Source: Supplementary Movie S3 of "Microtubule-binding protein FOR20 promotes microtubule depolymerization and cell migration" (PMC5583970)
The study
The authors use purified proteins to test whether FOR20 interacts with microtubules and tubulin and whether it affects microtubule dynamics. They also study FOR20 in cultured cells, but this movie contains no cells.

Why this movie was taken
It is the 1 µM FOR20 condition in a series with no FOR20, 0.1 µM and 1 µM. Short microtubule seeds, stabilised with the slowly hydrolysed GTP analogue GMPCPP and labelled with TAMRA (red), are held on a cover glass by anti-TAMRA antibody. Free porcine brain tubulin (12 µM, 10% labelled with Alexa 488, green) is supplied with GTP, so microtubule grown from the seeds appears green. FOR20 itself is not labelled. Single panel, red and green overlaid, imaged by TIRF microscopy at 35 °C, one frame every 2.5 s. The printed clock (min:s) runs from 00:00 to 19:57. Scale bar 10 µm.

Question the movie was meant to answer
How do the green microtubule segments on the seeds behave over time, at either end, when 1 µM FOR20 is present?

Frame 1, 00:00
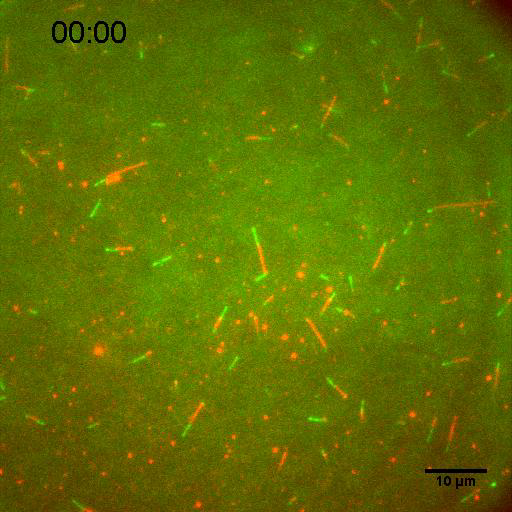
Microtubules here are being rebuilt from purified parts, so any change in their behaviour must come from tubulin, GTP and FOR20 rather than from a cell. TAMRA-labelled GMPCPP seeds resist disassembly and act as fixed templates, from which αβ-tubulin dimers carrying GTP can polymerise at both ends. From other work, the plus end grows faster and the minus end more slowly. GTP is hydrolysed soon after a dimer joins the lattice, so only a GTP-rich cap protects a growing end. When the cap is lost, the GDP lattice shrinks rapidly back to the stable seed (catastrophe), and growth can then restart. The experiment asks whether 1 µM FOR20 changes growth, shrinkage or the switching between them. FOR20 is unlabelled, so its binding cannot be seen, only its effect.

Assembly has already begun at clock 00:00: many seeds carry an Alexa 488 extension of roughly 2–3 µm, usually obvious at only one end, while others are nearly bare. The longer extensions are probably on plus ends, but one frame cannot establish polarity or show whether an end is growing or shrinking. Some Alexa 488 segments lack a clear seed; they may have nucleated spontaneously or grown from very short or dim seeds. The diffuse Alexa 488 haze indicates a remaining pool of free tubulin.

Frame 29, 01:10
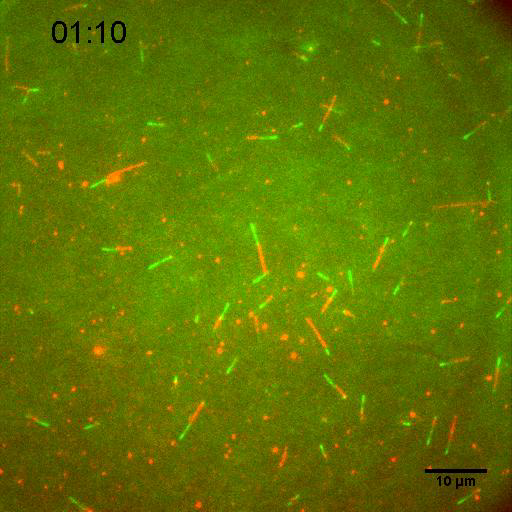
Most microtubules are growing slowly while a minority lose their whole extension, so dynamic instability persists with 1 µM FOR20. Over these 70 s many tips advanced by roughly 0.5–1.0 µm, as GTP-tubulin joined ends that presumably kept their caps. A long central seed that was nearly bare gained about 0.8 µm at one end, and its other end stayed bare. This continued asymmetry favours plus-end growth, though polarity remains unmarked.

At least nine extensions disappeared meanwhile, including a short one between 00:35 and 00:47 and another, on a long seed, between 00:57 and 01:05. Both left their TAMRA seeds behind, the pattern expected if catastrophe exposes unstable GDP lattice and shrinkage stops at the GMPCPP seed. Two segments of about 2.5–3.5 µm with little or no visible seed also went, each shortening from one end over roughly 10 s, so they depolymerised rather than detached. Loss at more than 10 µm/min is far faster than growth.

Catastrophe is therefore not abolished, but whether FOR20 changes its frequency needs the no-FOR20 movie.

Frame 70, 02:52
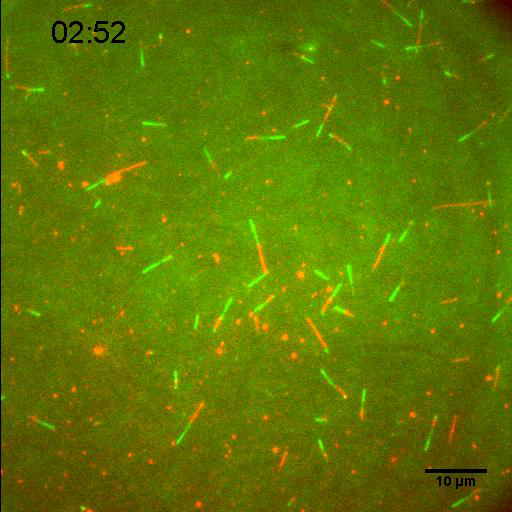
Individual microtubules are now cycling between growth and shrinkage, so 1 µM FOR20 still permits catastrophe and new growth from seeds. The long central seed retained its short extension until at least 01:45, was bare by 02:00, and then carried a small Alexa 488 tip again. Its GMPCPP lattice probably survived as a template on which GTP-tubulin began a fresh segment, rather than a shrinking end being rescued partway.

Persisting extensions mostly gained about 0.7–1.2 µm in 102 s, or roughly 0.4–0.7 µm/min. By contrast, a roughly 3 µm extension present until about 02:32 was gone from its seed by 02:47, implying loss at roughly 15 µm/min. Another segment without an obvious seed was only a remnant at 01:45 before vanishing, which favours depolymerisation over detachment in that case.

Several previously bare or dim seeds have begun extending, so free tubulin still supports assembly. Long growth is one-ended, but several seeds also carry a tip of half a micrometre or so at the other end. On one central seed that small tip vanished at about 02:08 while its main extension kept growing, so these are real polymer, probably slow minus ends.

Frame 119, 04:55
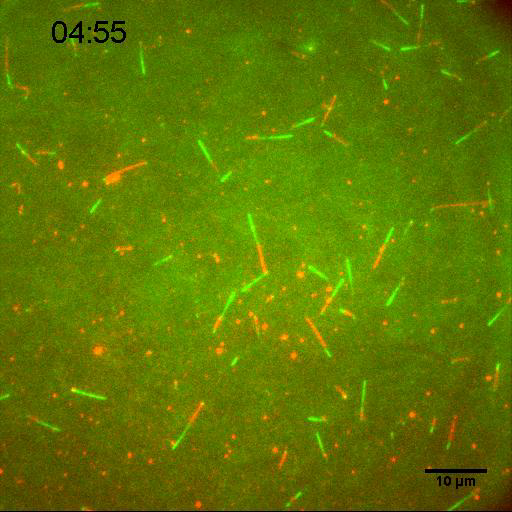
The microtubule population is turning over without synchrony: several GDP lattices collapse while neighbouring ends keep assembling. The seed attached to the bright TAMRA aggregate had a long extension at 03:12, only a short remnant at 03:32 and a bare end by 03:55. Two lower seeds lost theirs between 04:15 and 04:45. A segment of about 6 µm without an obvious seed, intact until about 04:45, has now lost about 2 µm from one end. That partial loss supports depolymerisation after cap loss rather than detachment.

Surviving tips mostly gained about 0.7–1.3 µm in 123 s (roughly 0.4–0.6 µm/min), so tubulin addition has not slowed noticeably. The regrown central tip is still lengthening, and a seed near the right edge has started a new extension.

One microtubule of about 5 µm appeared within seconds at about 03:35, lying against a TAMRA spot that was already on the glass. This is far too fast for tip growth, so it probably landed from solution, another possible source of segments without clear seeds.

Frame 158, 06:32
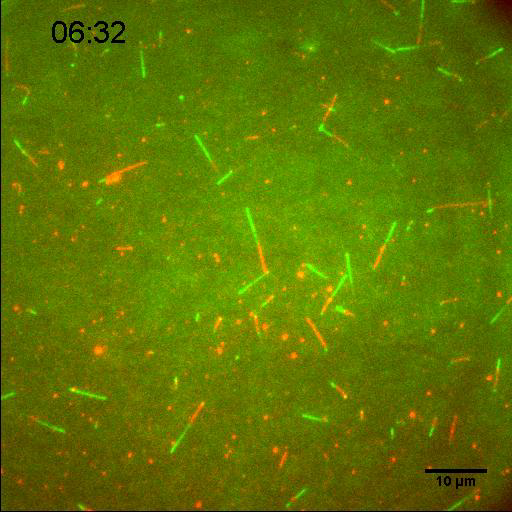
Several long microtubules have lost their caps and collapsed while others keep growing, so 1 µM FOR20 clearly does not hold mature extensions in a protected state. The clearest case lies above the long central microtubule: its extension crept forward until 06:00, lost about 3.5 µm by 06:15, leaving a dim remnant, and was a bare TAMRA seed by 06:32. Shrinkage was therefore about 14 µm/min, and remnants caught partway mark depolymerisation rather than detachment. The segment beside it, whose seed is no more than a small spot, likewise dwindled by 05:45 and was gone by 06:00.

At least six more extensions collapsed between about 05:40 and 06:10. This may be chance clustering of ends of similar age, since neighbours stayed sharp and kept growing, which argues against focus loss or a general failure of assembly.

Surviving tips gained roughly 0.6–1.1 µm in 97 s (about 0.35–0.65 µm/min), as before. New tips now mark the seed at the TAMRA aggregate, bare at 03:55, and the long seed near the right edge, showing that seeds still template regrowth.

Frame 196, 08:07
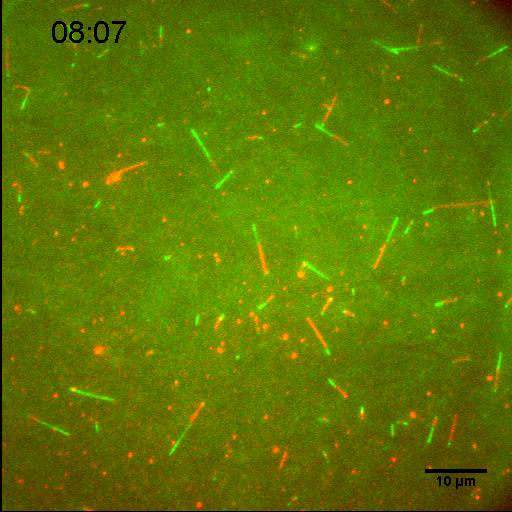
Catastrophes outpace replacement in the centre during this interval, so several of the longest extensions there shrink while neighbouring ends keep assembling. Two crossing microtubules were already short remnants at 06:47. By 07:05 the seedless one had vanished and the other's seed was nearly bare at that end. The small Alexa 488 tip at its opposite end persisted through the collapse, so the two ends of one seed lose their caps independently. A segment of about 5 µm meeting the bare end of the longest central microtubule shrank toward that contact by 07:20 and was gone by 07:35. Its sharp angle suggests a separate microtubule, not growth from the seed's second end.

The central microtubule itself held its length until about 07:57, then lost about 3 µm by 08:07, at roughly 17 µm/min. Some Alexa 488 lattice remains, so this is probably a collapse caught midway, though a rescue cannot yet be excluded. The seed at the TAMRA aggregate lost its regrown tip after 07:52, showing repeated catastrophe on one template.

Surviving tips still gain roughly 0.3–0.6 µm/min, and a nearly bare seed on the right has started an extension. Continued growth argues against exhausted free tubulin as the cause of these losses.

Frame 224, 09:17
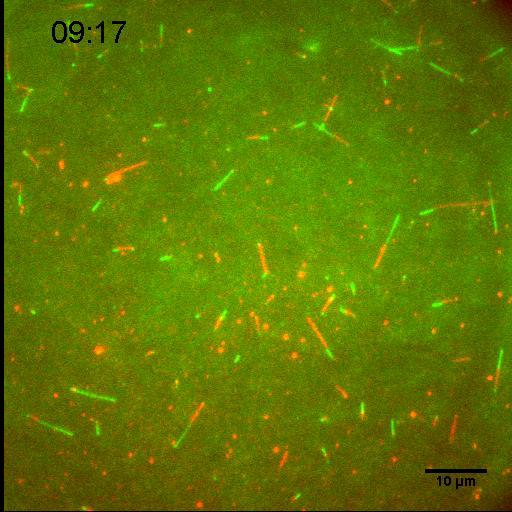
The central microtubule finishes its catastrophe, and other long extensions follow while neighbouring ends still add tubulin. The central seed is bare by 08:25, excluding the rescue left open earlier. By 08:42 a small Alexa 488 segment has reappeared beside its opposite end. It lies at the same sharp angle as the segment lost from that contact by 07:35, so it is probably that neighbouring microtubule regrowing from its own short seed, not minus-end growth of the central one.

A true rescue does occur at lower centre. A 6 µm extension lost about 1.7 µm between 08:15 and 08:23, stopped beside a TAMRA spot and then crept forward again. In other reconstitutions, stable GMPCPP-containing islands promote such rescues (PMC3260198), so the spot may have helped; that is a guess.

The long extension above and to the left of the central seed stayed intact until 08:42, was shrinking by 08:55, and was almost gone by 09:05, at nearly 20 µm/min. The seedless segment near the central aggregate vanished by 08:32. At lower right, an extension of about 3.5 µm disappeared between 09:05 and 09:17. These staggered losses fit independent cap failures.

Surviving tips mostly gained about 0.3–0.6 µm in 70 s, and several nearly bare seeds carry new tips. Slow growth and rapid collapse continue side by side.

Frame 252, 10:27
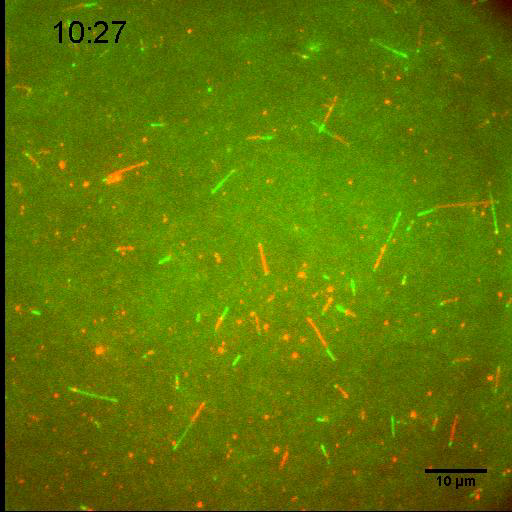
Losses outpace regrowth in this interval: about twenty Alexa 488 extensions collapse, many towards the edges of the field, and the surviving ends replace only part of that polymer. At upper right, an extension of about 4 µm was still long at 09:40, a dim remnant at 09:52 and a bare seed by 10:05. The lower-left extension, about 6 µm, began shrinking near 09:36, was still a remnant at 09:55 and reached its seed by about 10:12, at roughly 9 µm/min. A right-edge extension of about 3.3 µm was lost between 10:15 and 10:30 (at least 15 µm/min), leaving its TAMRA seed. The staggered timing again suggests separate cap failures.

The short segment regrowing at an angle beside the central seed is also gone, by about 10:05.

Surviving tips mostly gained about 0.3–0.6 µm in 70 s, while a seedless segment near the long right-hand seed lengthened and a bare seed at lower right acquired a small tip. Growth has slowed a little but continues, which argues against outright tubulin depletion. Extensions with 1 µM FOR20 still have finite lifetimes.

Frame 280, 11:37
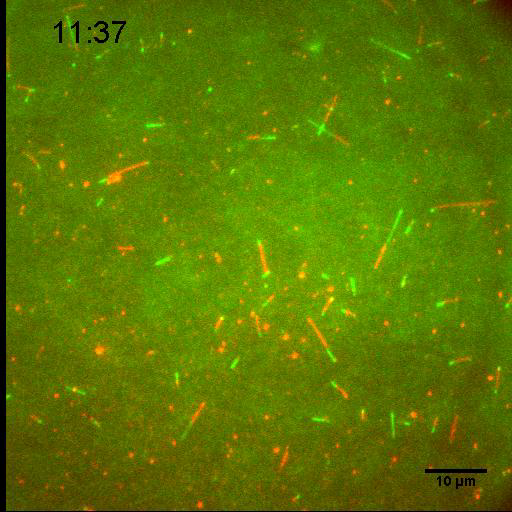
Seeds now go through whole cycles of collapse and regrowth, and new assembly appears on more templates than in the last interval. On the long right-hand seed, the extension was shrinking by 10:40 and gone by 10:50, but a small Alexa 488 tip had formed at the same end by 11:15. Fresh GTP-tubulin therefore probably restarted growth on the GMPCPP lattice within about 25 s. The microtubule crossing its other end shortened by 11:02 and vanished by 11:27.

At lower left, a microtubule of about 8 µm was intact at 10:50, then lost about 5 µm between 10:57 and 11:18, at roughly 15 µm/min. Shrinkage stopped about 2 µm short of the TAMRA spot near its far end and the stub has lasted about 20 s, so this is probably a rescue or a pause rather than loss down to a seed. A lower-central extension has lost about 2 µm since 11:25, probably a catastrophe caught midway.

The bare central seed carries a new tip at the end that collapsed by 08:25. The signal beside its other end is the angled neighbouring microtubule growing again. The tip on the aggregate's seed is lengthening, so 1 µM FOR20 still permits regrowth.

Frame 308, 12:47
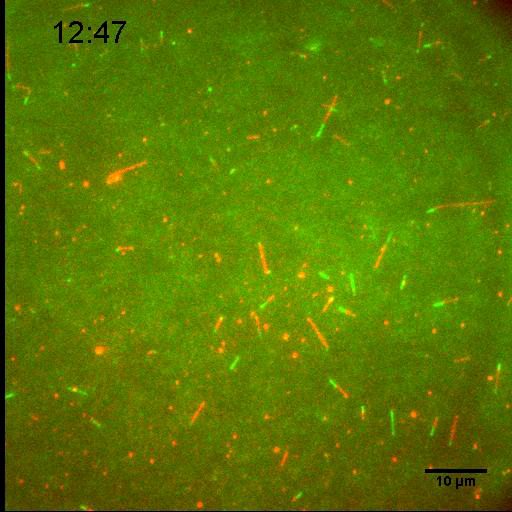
Catastrophes again outpace regrowth, and one of them reveals its speed. The roughly 6.5 µm extension right of centre held its length until about 12:20, then lost about 4 µm by 12:47. This is roughly 8–10 µm/min and still in progress, slower than the 14 µm/min or more seen elsewhere, so shrinkage probably varies between lattices. The track is continuous, so no long pause explains it.

At the upper crossing, one extension dwindled to a bare seed by about 12:07 while its partner gained about 0.7 µm, so cap loss is local to each end. The upper long central seed lost its tip by 12:07 and the angled segment beside its other end only at about 12:45. The aggregate's seed also lost its latest tip by 12:12. The lower long central seed lost nearly 3 µm by 12:02, and the lower-central extension caught shrinking is now gone, confirming catastrophe.

Tubulin still adds: the regrown tip on the long right-hand seed gained about 0.7 µm, and several peripheral seeds carry new or longer tips.

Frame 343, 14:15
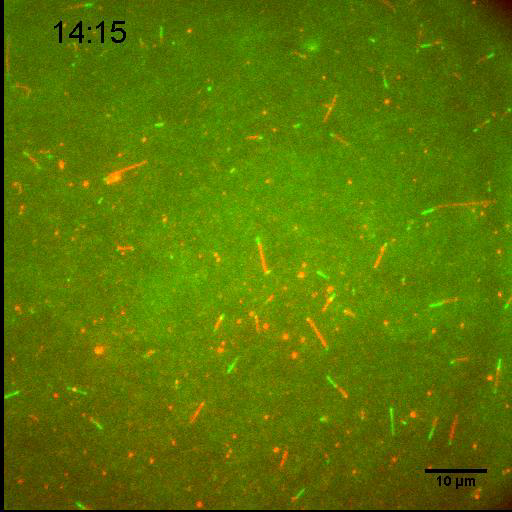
Catastrophes cluster in the central group this time, yet seeds beside the losses are restarting assembly, so cap loss still looks local to each end. The right-of-centre collapse is complete: its seed is bare by 13:02 and carries a small Alexa 488 tip by about 13:45, giving a further full cycle on one template.

The seedless segment nearby, over 3 µm long, was intact at 13:17, a remnant at 13:30 and gone by 13:35, at roughly 14 µm/min or more. Two neighbouring short extensions vanished between 13:30 and 13:45, leaving their seeds, while the adjacent seedless segment persisted. At the upper crossing, the partner that had outlived its neighbour shortened by 14:00 and was gone by 14:15.

Meanwhile, the upper of the two long central seeds had a clear new tip by about 13:05, which reached about 1.2 µm. The long right-hand seed's extension gained about 1 µm in 88 s (0.7 µm/min). Growth therefore remains slow and steady with 1 µM FOR20, but few central extensions now survive long enough to become long.

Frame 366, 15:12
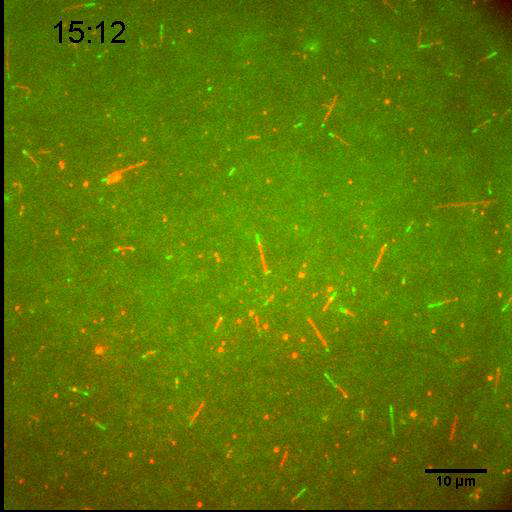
Catastrophe and re-initiation continue on different templates, with 1 µM FOR20 preventing neither. The long right-hand seed repeats its cycle: its regrown extension, about 2.3 µm long, survived until 15:02 and was gone by 15:12, at roughly 15 µm/min or more. The repeat at the same end shows that the GMPCPP template outlives the GDP lattice grown from it.

Nearer the centre, one seedless segment was intact at 14:35 and gone by 14:45. Another, lower down, was visibly shorter and dimmer at 14:40 before vanishing, which favours depolymerisation there. Several lower-right extensions also collapsed, leaving TAMRA seeds.

Meanwhile, a short central seed started a tip by 14:25 and kept it, and other bare seeds gained tips. The upper long central seed retains its extension, and a faint signal remains at the angled neighbour beside its other end. The extension on the seed below the lower long central seed gained about 0.5 µm, so tubulin addition remains slow but active, while new polymer stays mostly short.

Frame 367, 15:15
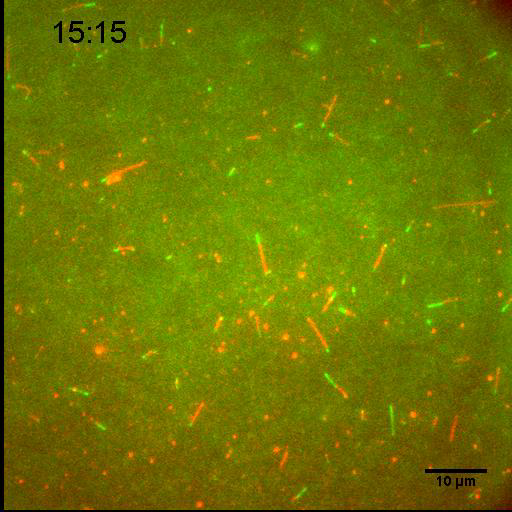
The microtubule population is essentially unchanged over these 2.5 s, as slow assembly predicts. At the 0.3–0.8 µm/min measured earlier, a growing tip would add only about 0.01–0.03 µm, too little to see here, so its unchanged length cannot distinguish growth from a pause. A collapsing GDP lattice at 8–20 µm/min would lose about 0.3–0.8 µm, enough to notice. The extensions on the upper long central seed, the seed below the lower long central seed and the lower-left seeds all keep their lengths, so these ends probably still hold their protective caps.

The TAMRA-channel background jumps across the whole field between these frames while the seeds keep their brightness above it, so this is an imaging step and not new seed material. The long right-hand seed stays bare after its latest catastrophe, with no new segment yet. A compact Alexa 488 spot is seen in this one frame just below the neighbouring extension at right. That is too sudden for tip growth, so it is probably labelled tubulin passing close to the glass. This interval neither strengthens nor weakens the case for a FOR20 effect.

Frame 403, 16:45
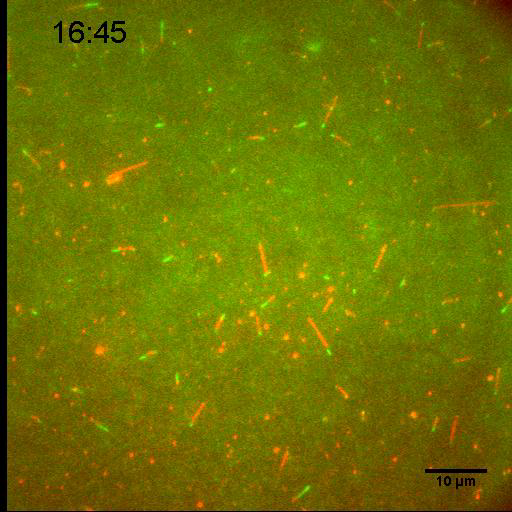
Catastrophe removes several long-lived extensions in this interval, while slow assembly continues on other ends. Between 16:00 and 16:15 the upper long central seed and the seed below the lower long central one lost extensions of about 2 and 3 µm. A seedless segment of about 5 µm at lower right began shrinking near 15:57, was half gone by 16:10 and was still a faint remnant at 16:22, averaging roughly 10 µm/min, so it depolymerised rather than detached. The right-hand extension had collapsed by 16:00, and the aggregate's seed kept its tip until 16:30 before losing it by 16:45.

The angled neighbour beside the upper central seed's other end is growing again. The lower long central seed's tip lengthened over the same period. A seedless segment at upper left emerged from a faint spot by about 15:45 and grew gradually. Earlier segments grew and collapsed from this same point, which favours a short or dim seed over landing or free nucleation.

The long right-hand seed remains essentially bare after about 90 s, although it restarted within 25 s earlier. Re-initiation is therefore variable, probably reflecting chance nucleation.

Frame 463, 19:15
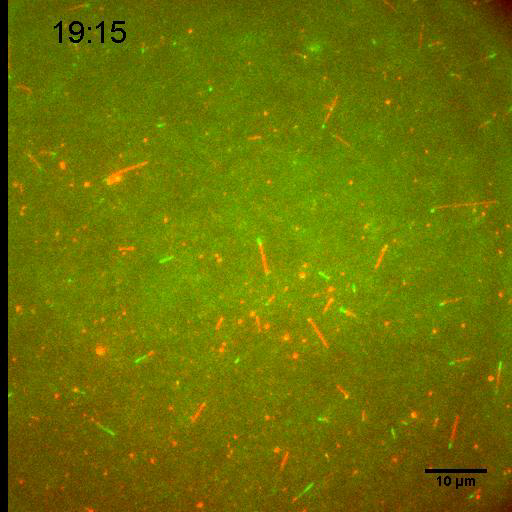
Catastrophe and restart keep alternating on the same templates, so 1 µM FOR20 still stops neither. The upper long central seed had restarted at the end it lost by 16:15: a small Alexa 488 tip is present by 17:10 and reaches about 1 µm. The angled segment beside its other end lengthened to about 1 µm, then vanished at about 18:30, the latest of several growth cycles of this neighbouring microtubule from the same spot.

Between 18:00 and 18:25 the lower long central seed, a short seed nearby and two seeds further out lost their extensions. The lower long central seed's 2 µm went in under 10 s, so shrinkage is as fast as before. Neighbouring growth continued, so this may be chance clustering.

A lower-left extension gained about 1.2 µm (0.5 µm/min), and two central seedless segments grew from small spots. The long right-hand seed restarted too: a tip of about half a micrometre formed by 17:05 and was lost by about 17:30, then a second began at about 18:20 and persists. Free tubulin therefore still supports assembly, but restarting a seed takes a variable time and some restarts fail early.

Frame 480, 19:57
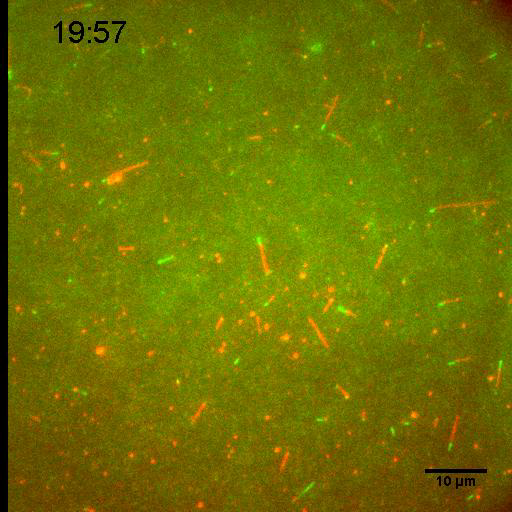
Catastrophes again remove several Alexa 488 lattices one after another, while other ends keep their polymer, so dynamic instability with 1 µM FOR20 lasts to the end of the movie. Of the two central seedless segments that had grown from spots, one is gone by 19:22 and the other, about 2 µm long, only between 19:30 and 19:35. At lower left, a seeded extension of about 2.5 µm is a faint remnant at 19:42 and a bare seed by 19:50. That remnant marks depolymerisation rather than detachment. A neighbouring segment of about 3.5 µm is also lost after 19:35.

The long right-hand seed and the upper long central seed keep their tips, and a lower-right seed's tip has lengthened slightly, so tubulin addition probably continues slowly.

Over 20 minutes, microtubules here grew slowly, collapsed quickly and restarted at variable delays. Whether FOR20 sets any of these rates can be judged only against the 0 and 0.1 µM movies.

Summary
Purified tubulin shows dynamic instability here: GTP-tubulin adds slowly to stable TAMRA-labelled GMPCPP seeds. When an end presumably loses its GTP cap, the GDP lattice shrinks quickly, usually right back to the seed, from which growth can restart. Many seeds already carried short extensions at 00:00. Surviving ends mostly grew at about 0.3–0.8 µm/min, slowing from roughly 0.6 to 0.4 µm/min over the movie, and several were 5 µm or longer by 06:32. Catastrophes occurred from the first minute. Between 05:40 and 10:27 they removed many of the longest extensions, including the long central one between 07:57 and 08:25. Shrinkage mostly ran at about 8–20 µm/min. Neighbours usually kept growing, so cap loss appeared local to each end. Rescue was rare: one shrinking end resumed growth at about 08:23, and one stalled at 11:18. Seeds collapsed and regrew throughout. By 19:57 most extensions were short and many seeds bare, although some ends still carried tips.

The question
The movie answers most of it. With 1 µM FOR20, Alexa 488 segments grow slowly, collapse fast and regrow, with long growth at one end of each seed, probably the plus end. Growth to 06:32, the collapses at 06:05–06:30 and 07:57–08:25, and regrowth at 10:40–11:37 show this. Many seeds also carry a slow tip at the other end, rarely above 1 µm, which vanishes abruptly and independently (the crossing seed kept its small tip through the 07:00 collapse). These are probably minus ends, though polarity is unmarked. FOR20 at this dose therefore abolishes neither growth nor catastrophe. Against the paper's 0 and 0.1 µM movies, the sampled main ends here grow more slowly (about 0.45 against 0.7 µm/min) and fail more often (about 0.2–0.4 against 0.1–0.2 catastrophes per minute of growth). That fits FOR20 slowing growth and destabilising ends, but it is one movie per dose and a modest sample of ends.

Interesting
1. Segments without a clear seed regrow repeatedly from the same point at the same angle (left of the central seed at 00:00, 11:37 and 19:57; beside the central seed's bare end). Weak TAMRA signal marks several of these points, so short or dim seeds probably template them rather than random landing. I am fairly confident. Longer TAMRA exposures or seed-free chambers, with and without FOR20, would test this.

2. Long extensions become scarcer after about 07:00. Catastrophes per minute of growth roughly double between the two halves of the movie, and growth slows. In other work catastrophe rises with microtubule age (PMC8713758), but here later extensions fail younger, so ageing ends alone do not explain it. Total polymer stays steady in the no-FOR20 movie, so falling GTP or active tubulin, photodamage, or slow FOR20 action in this chamber remain possible. Fresh GTP and tubulin, lower light, and FOR20 added midway would separate these.

3. Restart is usually quick, often within about a minute, but can take more than two, and some restarts fail early: the long right-hand seed, bare by 15:12, grew a tip by 17:05, lost it by 17:30 and began again at about 18:20. Chance nucleation could suffice, or FOR20 may hinder seed ends. Delay distributions across FOR20 doses, with labelled FOR20, would test it.

